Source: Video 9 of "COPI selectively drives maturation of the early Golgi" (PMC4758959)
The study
The authors use the anchor-away method in budding yeast (Saccharomyces cerevisiae) to inactivate the COPI vesicle coat quickly, and test what COPI does in secretion and Golgi dynamics. Rapamycin tethers the FRB-tagged COPI subunit Sec21 to an FKBP-tagged protein on the mitochondrial outer membrane.

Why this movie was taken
To follow an early and a late Golgi transmembrane protein together in living cells whose Sec21 had already been anchored to mitochondria. Green is GFP-Vrg4, an early Golgi marker; red is Kex2-mCherry, a late Golgi processing protease; blue is scattered light, showing cell outlines. Top panel: the original movie. Bottom panel: the same cells after editing, with fluorescence erased except for the structures chosen for tracking, each shown only while it could be resolved from its neighbours. Each frame is a projection of a deconvolved, bleach-corrected confocal Z-stack. Stacks are 3 s apart for 10.5 min; clock in min:sec. Room temperature. No scale bar in the frames.

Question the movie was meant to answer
When COPI is inactivated, how do the levels of the green and red markers in individual Golgi structures behave over time?

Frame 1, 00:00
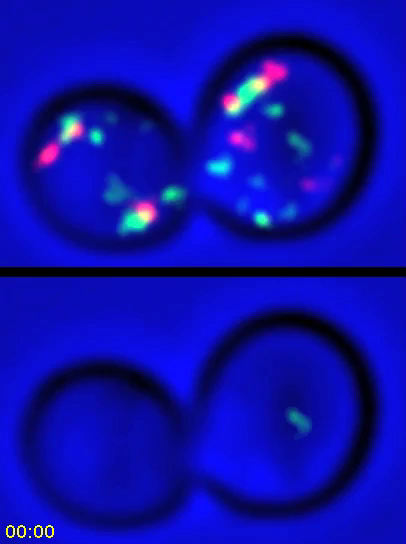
These two joined yeast cells, probably a mother and its large bud, carry a Golgi that is not stacked: individual cisternae lie scattered through the cytoplasm, so each can be followed as a separate spot. Other work shows that a cisterna normally matures, losing early residents such as the GDP-mannose transporter Vrg4 and then acquiring late ones such as the protease Kex2, with only brief overlap. COPI vesicles are thought to help by carrying resident proteins back to younger cisternae. Here Sec21 is already held on mitochondria, so the movie asks whether individual structures can still exchange one marker for the other without working COPI.

At this moment, Golgi membranes persist as discrete bodies, and the two markers are not uniformly mixed. Some structures carry mainly Vrg4 and a few mainly Kex2, but the brightest ones in both cells join the two, with Vrg4 and Kex2 side by side and overlapping where they meet. These could be hybrid compartments with separate domains, or neighbouring cisternae clustered or superimposed by the projection; a single time point cannot decide. The structure isolated for tracking, in the larger cell, holds modest Vrg4 and no evident Kex2, making it a clean starting point for seeing whether Kex2 arrives and Vrg4 leaves.

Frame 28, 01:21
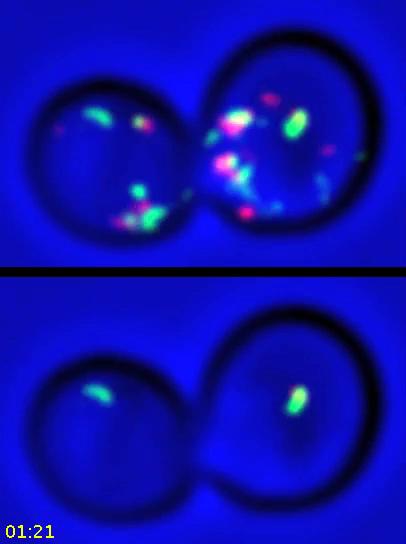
With Sec21 anchored away, Kex2 still enters and leaves Golgi structures, but Vrg4 does not leave when Kex2 arrives. In the larger cell, the tracked structure gains Kex2 at one end by 00:27, and this Kex2 is strong and polarized from 00:33 to about 01:12. It then wanes, leaving by 01:21 a bright, Vrg4-dominated body with only a weak Kex2 remainder. Vrg4 varies a lot from one moment to the next, but it persists throughout and ends brighter than it began. In the smaller cell, a second structure, isolated by 00:48, carries a large Kex2 domain beside Vrg4. That domain is still strong at 01:12 and gone by 01:18 to 01:21, while dim Vrg4 remains.

This is not the normal one-way replacement of Vrg4 by Kex2. Probably Vrg4 depends on COPI vesicles for its removal, whereas Kex2 can still be delivered and exported by another route; other work points to vesicles made with the clathrin adaptors AP-1 and Ent5 (PMC12458367). The side-by-side markers favour hybrid structures, but docking of a separate Kex2 compartment could look similar: at 01:12 a Kex2 strand reaches the larger cell's structure from one side, and at 01:18 a separate Kex2 body lies there.

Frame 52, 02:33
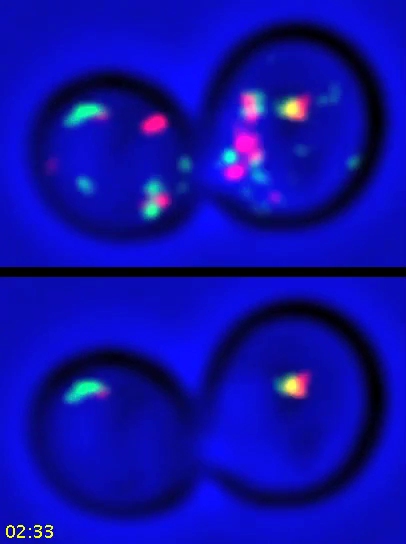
The tracked structure in the larger cell now takes up Kex2 for a second time, so Kex2 arrival here is repeatable rather than a final step of maturation. After its first load left, the structure held essentially only Vrg4 from 01:27 to 01:45. Kex2 returned weakly at 01:48, flickered, and from 02:12 formed a strong domain at one end, broadly overlapping Vrg4, which is still there at 02:33. The smaller cell's tracked structure also keeps its Vrg4, gaining only small, short-lived Kex2 patches at one end from 01:48 onward.

Repeated filling of a Vrg4-retaining body suggests that Kex2 recycling continues without COPI while Vrg4 stays trapped; repeated contact with a separate Kex2 compartment remains possible.

Not every structure behaves this way. An untracked body on the neck-facing side of the smaller cell, which carried Vrg4 alone until 01:18, is mixed from 01:21 to 01:39 and then almost purely Kex2 from 01:42 to 02:33. That is the order of normal maturation, so some Vrg4 may still be able to leave, although a Vrg4 body and a Kex2 body that overlapped and parted would look the same.

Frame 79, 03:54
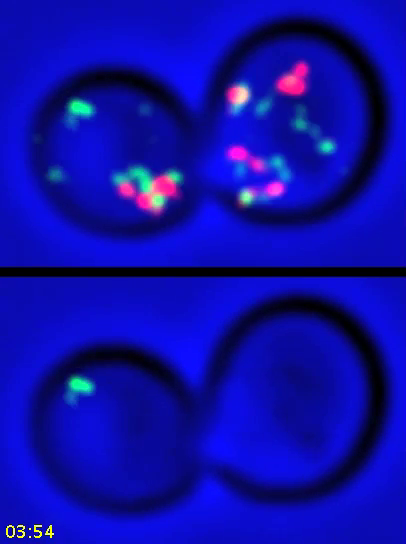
The smaller cell's tracked Golgi structure now goes through a fuller Kex2 cycle while keeping Vrg4. Its small Kex2 patch becomes a large domain at one end by 02:45, shrinks to the tip by 03:00 and is gone by 03:12. The body then carries only Vrg4 through 03:54. Docking deserves weight here, because the nearby Kex2-only body vanishes between 02:33 and 02:36, just as Kex2 on the tracked body starts to rise. It may have moved onto that body rather than delivered Kex2 through carriers.

The larger cell's tracked structure does not follow the same rule. From 02:36 until tracking stops at 02:45 it is dominated by Kex2, with Vrg4 down to roughly a third of its earlier level. A Kex2-rich body stays in that place, carrying only small Vrg4 patches, until about 03:18, and its Kex2 is gone there by 03:30. If this is the same structure, it lost most of its Vrg4 while holding Kex2. Small Vrg4 pieces beside it at 02:36 to 02:42 could mean separation instead.

In the smaller cell, Kex2-rich membranes gather near the neck into a large mass by 03:12 to 03:42, which shows interspersed Vrg4 and Kex2 pieces at 03:54, so some apparent hybrids are probably clusters.

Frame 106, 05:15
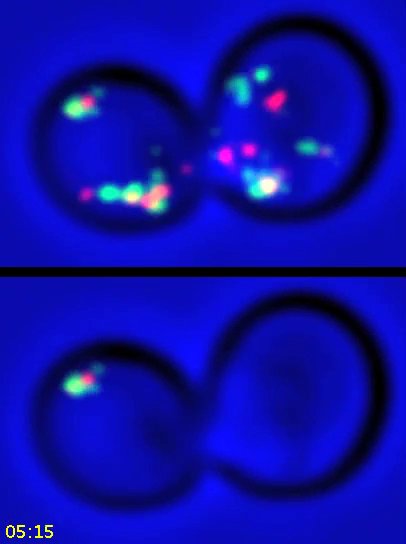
The smaller cell's tracked Golgi structure keeps its Vrg4 and begins loading Kex2 yet again, so the late protease continues to visit a body that does not mature. After another stretch of Vrg4 alone, two small Kex2 pulses cross it, a very faint one at 04:18 to 04:21 and a clearer one at 04:36 to 04:42. Both fade, leaving a compact Vrg4 body at 05:00, and from 05:03 Kex2 returns, forming a distinct domain at one end by 05:15. Vrg4 fluctuates without lasting loss. No separate Kex2 body is visible beside the structure at 05:00, which favours delivery by small carriers over docking, though a fast-moving compartment could be missed.

An untracked body on the neck-facing side of the larger cell probably behaves similarly: it is mixed at 03:54, but essentially only Vrg4 remains from 04:48. The same cell also holds the opposite kind of structure, a Kex2 body with almost no Vrg4 that lasts from 03:54 to 05:00, so a late compartment clear of Vrg4 still exists without working COPI. Near the neck in the smaller cell, the Kex2-rich mass at 04:21 spreads into a row of Vrg4, Kex2 and mixed pieces, supporting a cluster rather than one giant cisterna.

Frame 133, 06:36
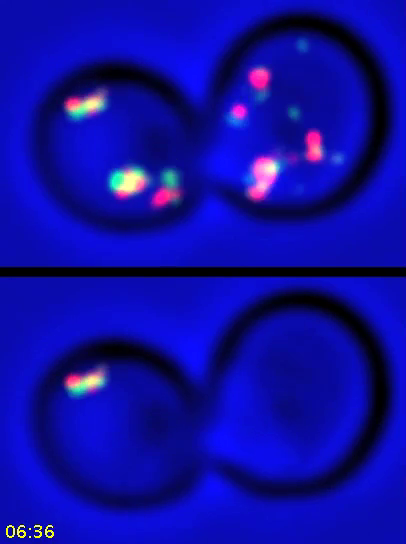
The smaller cell's tracked Golgi structure now holds Vrg4 and Kex2 together for a long stretch instead of exchanging one for the other. Kex2 spreads from one end at 05:15 to overlap much of the body by 05:42, and it is still strong at 06:36. It falls to a trace only for a moment at 05:54, when the structure appears as two small, linked Vrg4 lobes, and is strong again at 05:57. Kex2 lies at the opposite end by 06:03 and fills two lobes flanking a small Vrg4 piece at 06:24. Vrg4 dims at times but is clear again at 06:36, so it has not been exported for good. More than a minute of shared occupancy fits a hybrid body that cannot shed its early resident. Kex2 at different ends argues against one fixed late domain, though the separating lobes keep open the possibility that several compartments meet and part here.

One untracked body in the larger cell, away from the neck, shifts from mostly Vrg4 at 05:21 to mostly Kex2 by 05:39, then varies. Faint Vrg4 spots beside it suggest separation, but true Vrg4 loss cannot be excluded. The smaller cell's row of pieces gathers into a compact mixed mass with a Kex2-rich neighbour, probably through clustering.

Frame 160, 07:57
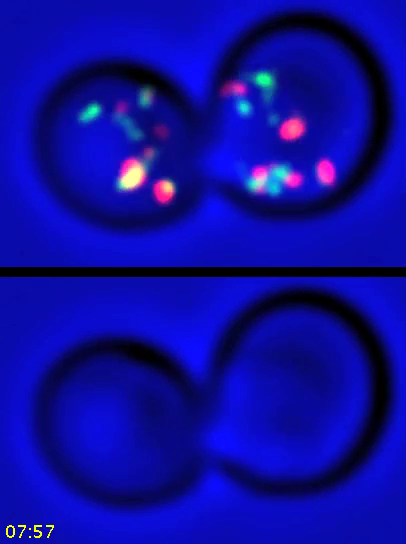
The smaller cell's tracked Golgi structure never completes a switch to late identity: it still holds Vrg4 when tracking ends at 07:39, nearly seven minutes after it was first isolated. Kex2 is present all through this interval, overlapping one end at 06:48, in two lobes at 07:03 and forming a large domain beside a Vrg4-bearing body at 07:27 to 07:30. Counted from 05:12, the two markers have now shared this body for almost two and a half minutes. By 07:42 only dim, scattered Vrg4 and Kex2 pieces occupy this area, so fragmentation or the parting of clustered compartments is plausible. The compact Vrg4 body there at 07:57 may be its remnant, but continuity is lost.

Near the smaller cell's neck, strong Kex2 at 07:03 is absent at 07:18 but back by 07:21 to 07:24, so Kex2 membranes there move within seconds. In the larger cell, the Kex2-rich body away from the neck gives way to faint Vrg4 at 07:03, then Kex2 reappears nearby, so that earlier shift was probably not stable maturation. Another small body in the middle of this cell, with faint Vrg4 alone at 07:06, carries Kex2 at 07:09 and mainly Kex2 from 07:24. It looks like normal maturation, unless a Kex2 body simply moved in.

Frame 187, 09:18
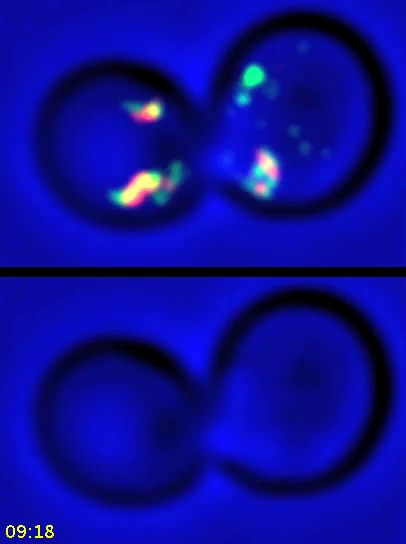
Kex2 keeps leaving Golgi membranes while Vrg4 stays, now in structures not chosen for tracking. In the larger cell, the group on the neck side, away from the big mixed cluster, carries Kex2 next to Vrg4 until 08:24 to 08:30. It has only Vrg4 from 08:33 to 08:54, and although brief Kex2 patches touch it at 08:57, 09:09 and 09:15, it is a bright, compact Vrg4 body at 09:18. That is the reverse of normal maturation.

The larger cell's isolated Kex2-rich bodies are also short-lived. Several are present at 08:12; the one in the middle of the cell is gone by 08:39 and leaves hardly any Vrg4, as a normal late cisterna would. Another is strong at 08:48 and again at 09:09, but none is evident at 09:18. They may have lost Kex2 to carriers or joined the mixed cluster, which keeps both markers throughout. Bleaching alone would not spare that cluster.

In the smaller cell, the largest mixed body retains strong Vrg4–Kex2 overlap for the whole interval. It could be a hybrid, or several bodies held together. In this cell's other group, Vrg4 and Kex2 pieces lie apart at 09:09 and form one compact mixed body at 09:18, probably by clustering, so fast Kex2 loading is not the only source of apparent hybrids.

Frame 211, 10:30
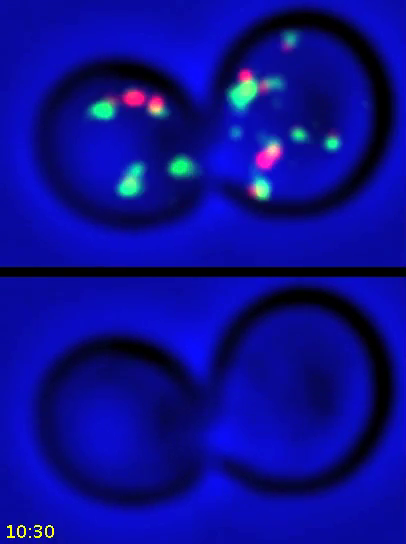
The smaller cell's large mixed Golgi mass comes apart, and its Vrg4 outlasts its Kex2. The markers still overlap strongly at 09:30, but by 09:54 a Vrg4-only body lies beside a Kex2-rich one, so at least part of the mass was probably a cluster. Kex2 in this region has then fallen to about a third and keeps flickering, overlapping one Vrg4 body at 10:12 and 10:27. At 10:30 two Vrg4 bodies remain with hardly any Kex2, a state seen only in the last moment of the movie.

The same cell's other group separates too: a Kex2-only body stands apart from Vrg4 pieces at 10:06 and has Vrg4 directly against it at 10:18, so contact between compartments remains a real alternative. In the larger cell, the neck-side Vrg4 body is visited again and again by short-lived Kex2, as a cap at 09:21, a larger patch at 09:45 and others at 10:03, 10:18 and 10:27. Each of the first four is gone or nearly gone within about three to nine seconds, while Vrg4 persists. Such brief visits suit passing contact at least as well as filling by vesicles.

No structure is being tracked now. Vrg4 is retained as expected if its recycling needs COPI, and Kex2 remains mobile without it, though its carrier is not identified here.

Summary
Yeast Golgi cisternae are separate bodies that, in other work, mature by losing early residents such as Vrg4 and gaining late ones such as Kex2. Here, with the COPI subunit Sec21 already anchored to mitochondria, Kex2 repeatedly entered and left bodies that kept Vrg4. In the larger cell, a Vrg4 body acquired Kex2 by 00:27, lost it by 01:27 and loaded it again from 01:48. In the smaller cell, Kex2 was lost by 01:18 to 01:21, peaked again at 02:45 to 02:54 and was gone by 03:12. After small pulses, Kex2 then stayed with Vrg4 from 05:12 until tracking ended at 07:39. The larger cell's body is less clear at its end: it became Kex2-dominated, with low Vrg4, by 02:36 to 02:45. Elsewhere, some bodies went from Vrg4 to nearly pure Kex2, and mixed masses gathered and separated. Probably Vrg4 export depends on COPI vesicles, whereas Kex2 still recycles through other carriers, in other work those made with the clathrin adaptors AP-1 and Ent5 (PMC12458367), which are not visible here.

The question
In individual tracked structures, Kex2 rises and falls while Vrg4 mostly persists with fluctuations. The larger cell shows this at 00:00 (Vrg4 only), 00:33–01:12 (strong Kex2), 01:27–01:45 (Vrg4 only) and 02:12–02:33 (both). The smaller cell shows it at 00:48–01:12 (both), 02:45 (both), 03:12–04:12 (essentially Vrg4 only) and 05:12–07:39 (both). In the paper's companion movie of the same two markers, with no COPI anchoring described, two tracked cisternae lost Vrg4 for good within about 12 seconds of Kex2's arrival, so repeated or minutes-long sharing is abnormal. The answer is clear for the smaller cell's structure, and for the larger cell's only until about 02:33. It is partial for the Golgi as a whole: just two structures were tracked, crowding permits docking and separation of distinct compartments, and some untracked bodies, such as the one in the smaller cell that was Vrg4-only until 01:18 and Kex2-only from 01:42 to 02:33, look as if they matured.

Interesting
1. Kex2 often first appears at one end of a Vrg4 body, and by 06:03 lies at the opposite end from before. Kex2 may enter through local, movable domains, or a Kex2 compartment may dock there, as the loss of a nearby Kex2 body between 02:33 and 02:36 hints. I am moderately sure of the pattern and unsure of the cause. Faster super-resolution imaging, or photoactivating Kex2 in neighbouring bodies, could distinguish them.

2. Kex2 loads differ greatly in length: about a minute in the larger cell's first load, about half a minute for the smaller cell's peak near 02:45, only seconds at 04:36–04:42, and almost two and a half minutes from 05:12. Late-Golgi coats may assemble in bursts, with export failing to keep up later. The variation is fairly secure; this mechanism is a guess. Imaging clathrin adaptors or Arf activators with Kex2, then inactivating them, would test it.

3. Golgi bodies gather into rows and mixed masses, then part (05:15, 07:57, 10:30). Tethering without completed fusion could explain this, as could chance crowding or mitochondrial anchoring of Sec21-bearing membranes. Clustering is likely; its cause is uncertain. A mitochondrial marker, control cells without rapamycin and tether mutants would help.

